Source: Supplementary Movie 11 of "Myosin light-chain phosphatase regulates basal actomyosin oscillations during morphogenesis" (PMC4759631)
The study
The authors film the basal side of follicle cells, the epithelium surrounding the germline in Drosophila egg chambers, to study how actin and myosin there are controlled while the egg chamber elongates.

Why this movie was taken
It is a drug test. A living stage 10 egg chamber, otherwise control, is cultured with jasplakinolide (6 µM in the methods), a drug that stabilises F-actin. Lifeact-GFP (green) reports F-actin; Sqh-mCherry (red) reports the myosin regulatory light chain; overlap looks yellow. Single panel, focused on the basal surface. General methods: confocal stacks of 11–12 slices, 0.42 µm apart, one every 30 s; 60 frames would be about 30 min if none were skipped. Chambers were filmed 30 min before the drug and 40 min after adding it; the file does not say when its first frame falls. No clock or scale bar is visible.

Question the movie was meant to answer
How do the amount, arrangement and changes over time of basal F-actin and myosin behave with this drug present?

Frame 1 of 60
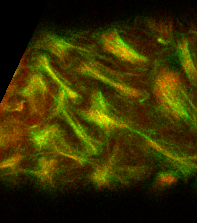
The basal face of each follicle cell carries contractile actin bundles resembling stress fibres, anchored by integrins to the basement membrane around the egg chamber. In other work on stage 9–10 chambers, these bundles lie mostly parallel, across the long axis, and myosin II loads onto them and leaves again every several minutes, out of step between neighbours. Together with the matrix, this pulsing squeezes the chamber's girth and favours elongation; F-actin and myosin both oscillate, without net build-up (PMC7961075). Such pulses need actin that can be remodelled as well as active motors. Jasplakinolide slows filament disassembly and can promote nucleation, so it tests whether basal actin turnover sets how much myosin is recruited and when.

Here F-actin is gathered into coarse, separated bundles and broad patches, with sparse filaments between them. Many bundles run obliquely in roughly one direction, but others branch, converge or end in clumps, so the network is less orderly than the typical parallel array. Sqh overlaps much of this actin, placing myosin where it could pull. Its share varies: some patches are myosin-rich, while other bundles are mostly Lifeact. That could reflect cells caught at different pulse phases, or uneven focus on a curved surface. Coarse and branched bundles also occur in this study's untreated stage 10 chambers, so this frame does not tell whether the drug is already acting.

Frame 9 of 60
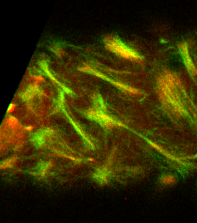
Most basal bundles keep their positions and shapes over these roughly four minutes, if frames are 30 s apart, while their myosin load shifts modestly. The joined bundles near the cut-off side of the field become more purely Lifeact, so Sqh there has fallen relative to F-actin. The broad bundle of one cell at the upper margin instead becomes narrower, slightly shorter and brighter in both markers, as local contraction would produce, though sharper focus could contribute. Stable filaments with exchanging myosin would fit jasplakinolide, but four minutes cannot separate this from part of a normal pulse.

The clearest change is in cells beside that cut-off side: a small actomyosin patch brightens first, then compact Sqh-rich clumps gather next to it, and another appears near a neighbouring bundle by the end. Clumps rather than aligned bundles suggest local cortical contraction, perhaps on drug-stabilised actin. Blebbing, stressed cells or cortex entering the focal plane remain alternatives.

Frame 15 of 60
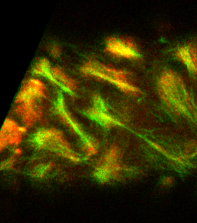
Myosin now loads onto the basal cortex of several neighbouring cells almost together, mostly in the last minute or so of this roughly three-minute interval. Sqh rises beside the joined Lifeact bundles that had looked myosin-poor, along the central oblique bundle, and in the lower fan-shaped arrays. Those bundles barely move, so myosin is probably being recruited to existing actin, much of it sparser meshwork alongside the dense cores. The diffuse Sqh between bundles dims, as a shift from cytoplasm to cortex would produce, though a small focus change could contribute. The branched cluster in mid-field instead loses Sqh relative to F-actin, so recruitment is not uniform.

In the cell beside the cut-off side, the Sqh clump spreads into a broad actomyosin mass. The small patch at the very edge slips out of the field while still bright, so its fate is unknown. The upper bundle shortens slightly further, consistent with contraction. Myosin therefore still exchanges on persistent actin; whether it will unload remains open.

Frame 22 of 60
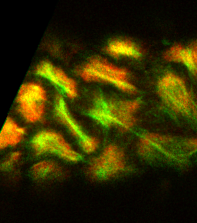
Myosin loading spreads through most cells, and the basal actomyosin of individual cells is condensing into compact, better-bounded masses. Sqh rises over roughly three and a half minutes along the flanks of the broad oblique bundle and the bundle toward the upper corner. It also fills the meshwork beside the branched mid-field cluster, so that cell's earlier relative loss of myosin was not lasting. The diffuse Sqh between masses keeps dimming, by more than in the previous interval, as expected if a cytoplasmic pool is being drawn onto the cortex. Recruitment reaches the upper edge of the lower fan later. The upper-margin bundle, loaded early, has passed its peak and begins to lose Sqh, so neighbours differ in timing.

The broad mass beside the cut-off side rounds into a dense oval, and the two joined bundles near it draw apart, leaving only faint F-actin between them. Fine filaments between masses fade and part of the long mid-field fibre weakens, while thick Lifeact cores persist. Myosin is probably gathering the sparser, less firmly anchored meshwork around stable cores. A slight focus shift could also hide thin basal filaments. Sustained loading fits drug-stabilised actin, but a slow pulse is not excluded.

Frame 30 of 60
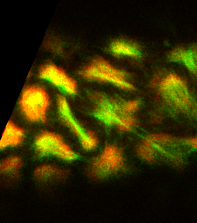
Myosin loading now splits by cell: some basal cortices unload while neighbours keep gathering actomyosin, over roughly four minutes. The bundle at the upper margin gradually loses Sqh but keeps its Lifeact core. Its neighbour toward the upper corner holds its Sqh at first, then loses most of it within about two and a half minutes, again without losing Lifeact. Bleaching is an unlikely cause, because Sqh holds or rises elsewhere. Myosin can therefore leave actin that persists, which answers the earlier open question and argues against a uniform, sustained lock-on by the drug.

Beside the cut-off side, the oval mass becomes rounder and brighter in both markers, and the bundle above it gains Sqh. F-actin is probably being concentrated there along with the motors, by contraction or drug-promoted assembly. Sqh also condenses into patches at the far side of the branched cluster, in the lower central mass and at one end of the fan, whose long fibre fades. Myosin is probably pulling loose meshwork into local foci, though a slight focus shift could also weaken thin fibres.

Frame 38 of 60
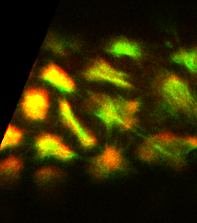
Neighbouring cells diverge further: myosin keeps leaving the basal actin near the upper margin while actomyosin accumulates beside the cut-off side, over about four minutes. The upper-margin bundle gradually becomes almost purely Lifeact, and the broad oblique bundle below it now loses Sqh too, yet Lifeact holds or rises slightly in both. Motors therefore detach without the stabilised filaments coming apart.

Beside the cut-off side, the oval mass loses its small tail, and its Lifeact still brightens; Sqh is already at display saturation. The slender bundle next to it gains Sqh along its length and shortens by about a tenth, as contraction would produce. The oval gained myosin steadily from about frame 9 until its display saturated near frame 30, and it remains loaded some 14 minutes after the start, longer than a typical pulse. Prolonged recruitment to persistent actin is probable there, though stress remains possible.

The lower central mass condenses into a compact, Sqh-rich focus as surrounding actin fades, consistent with inward pulling on meshwork or slight defocus. The branched cluster changes only modestly.

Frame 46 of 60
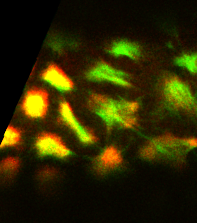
Myosin unloading spreads through the upper and far cells, while cells beside the cut-off side hold on to theirs. Over about four minutes the broad oblique bundle gradually loses most of its remaining Sqh, and the bundle toward the upper corner, already myosin-poor, loses a little more, yet their Lifeact-marked shapes barely alter. The far-side bundle also becomes more Lifeact-dominated, and the upper edge of the lower fan, a late loader, starts to lose Sqh. Release therefore follows loading, but slowly, which suggests a prolonged pulse rather than a permanent lock. Falling motor activation is a likely cause, because the actin remains; in untreated follicle cells, myosin phosphatase gathers at the basal cortex about a minute after myosin does (PMC5865161).

Near the cut-off side, the slender bundle draws in at its lower end, shortening by about another tenth, and the bundle below it gains Lifeact relative to Sqh as its tail retracts slightly. Contraction is probably packing filaments there, perhaps with drug-promoted assembly. The oval mass stays loaded, but near-saturated display hides further gains, and the Sqh rim on one side of it and its neighbours is mostly a channel offset. The lower central focus persists, and the branched cluster changes little.

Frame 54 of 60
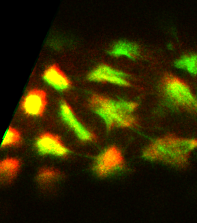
Myosin unloading now reaches the cut-off side, while some cells that had released it begin to reload. The slender bundle gradually loses Sqh over about four minutes, most clearly along its lower part, but keeps its Lifeact core and shortens by a few per cent more. The bundle above the oval also starts to lose Sqh. The broad oblique bundle instead regains a little Sqh, starting about a minute into the interval and levelling off after two to three minutes, and the far-side bundle gains a similar amount, from its upper end. Lifeact in the broad oblique bundle hardly changes meanwhile, so this gain is probably recruitment rather than focus. Persistent actin therefore still supports recruitment as well as release, probably in slow, out-of-step cycles.

The lower central focus and its neighbours along the lower margin brighten in both markers in a single step at the start, which fits that side of the curved chamber coming into focus. The lower central focus then brightens further and broadens more gradually, and the lower fan recovers some Sqh across its meshwork. Further recruitment is possible in both, but focus cannot be excluded. The oval stays loaded.

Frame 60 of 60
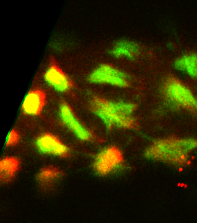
Myosin leaves several basal actin bundles again over these roughly three minutes, while the oval, the bundle masses near it and the lower central focus stay loaded. The slender bundle loses most of its remaining Sqh early, at its upper end, yet shortens slightly again. The far-side bundle gradually becomes Lifeact-dominated, and the branched cluster loses Sqh across much of its meshwork. The broad oblique bundle also unloads, but its Lifeact outline fills in rather than fading. The reloading in those far-side and oblique bundles was therefore small and lasted only several minutes, like a weak pulse on actin that never came apart. The lowest mass at the cut-off side is slipping out of the field, so its dimming is not a reliable loss. The sharp Sqh-channel dots appearing suddenly near the fan extend beyond the tissue, so they are unlikely to be myosin recruitment.

Across the movie, thick F-actin bundles persist while myosin comes and goes, and some masses hold myosin for most of the film. Stabilised actin probably prolongs recruitment without blocking release, which may reflect falling motor activation. In the study's solvent movie, F-actin patches repeatedly form and disperse along with myosin, so this persistence of actin is a plausible drug effect, though only one chamber of each is seen.

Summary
Follicle cells squeeze the egg chamber with basal actin bundles that myosin II loads and leaves; other work shows pulses every several minutes, with no net build-up of actin or myosin (PMC7961075). Here jasplakinolide should slow the actin turnover behind those pulses. Times assume 30 s per frame.

At the start, coarse bundles, long fibres and sparse filaments coexist, with uneven Sqh. By about 7 min (frame 15), several neighbouring cells load myosin almost together, often beside F-actin cores rather than on them, while diffuse Sqh between bundles dims until about frame 22. By about 15 min (frame 30), thin fibres have faded and actomyosin has condensed into separate, compact masses, probably because myosin gathers loose meshwork. Cells then diverge. Upper cells largely lose Sqh by about 23 min (frame 46), and the far-side bundle loses some, but they keep their F-actin, while cells beside the cut-off side stay loaded. Some bundles briefly regain a little Sqh around 27 min (frame 54). At the end, Lifeact-dominated bundles lie near masses still rich in both markers.

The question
The movie answers this in good part. With the drug present, basal F-actin becomes more concentrated and less fibrous: sparse filaments and bundles (frame 1) give way to compact, mostly brighter masses (frames 30–60). The unevenness of Lifeact across the tissue roughly doubles; in the solvent movie it stays about level. Myosin rises in many cells (frames 15–30), then falls in some while F-actin remains: in the broad oblique bundle Sqh halves between frames 22 and 46 as Lifeact rises by almost a fifth. Myosin residence varies between cells, from several minutes to most of the movie. In the solvent movie, small areas of cortex show about two rises and falls of both markers in 48 frames; here most show one slow rise or none in as many frames. The drug probably uncouples actin loss from myosin release, and supports stronger, longer recruitment without preventing release. Limits remain: one chamber per condition, saturated display in the brightest masses, focus changes at the margins, separately aligned channels, an unknown drug time and an unstated frame interval for the solvent file.

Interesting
First, shortening outlasts myosin. The slender bundle near the cut-off side shortens by about a quarter between frames 15 and 46, then by a further eighth or so by frame 60 while it loses most of its Sqh. The broad oblique bundle also keeps shortening after unloading. Stable crosslinked actin may act as a ratchet under remaining motors, its end anchors may slip, or its ends may be trimmed. Confidence is moderate. Laser cutting would test stored tension, and a tagged integrin or talin would show anchor movement.

Second, myosin often loads beside Lifeact-rich cores (frame 15), and some of that flanking region later becomes F-actin-rich, as in the broad oblique bundle (frames 30–60). The flank loading is much wider than the channel offset and remains once the channels are aligned. Recruitment might precede bundle growth. Confidence is moderate. Local optogenetic Rho activation would test it.

Third, loading starts in many cells within about two minutes, unlike the out-of-step patches of the solvent movie, but release differs by region: the oval and its neighbours beside the cut-off side, and the lower central focus, keep myosin longest. The shared start could mark the drug taking effect, and position-dependent Rho signalling or local stress could explain the uneven release. Confidence is low from one chamber. A time-stamped drug addition, and repeats with a Rho sensor and a viability dye, would help.

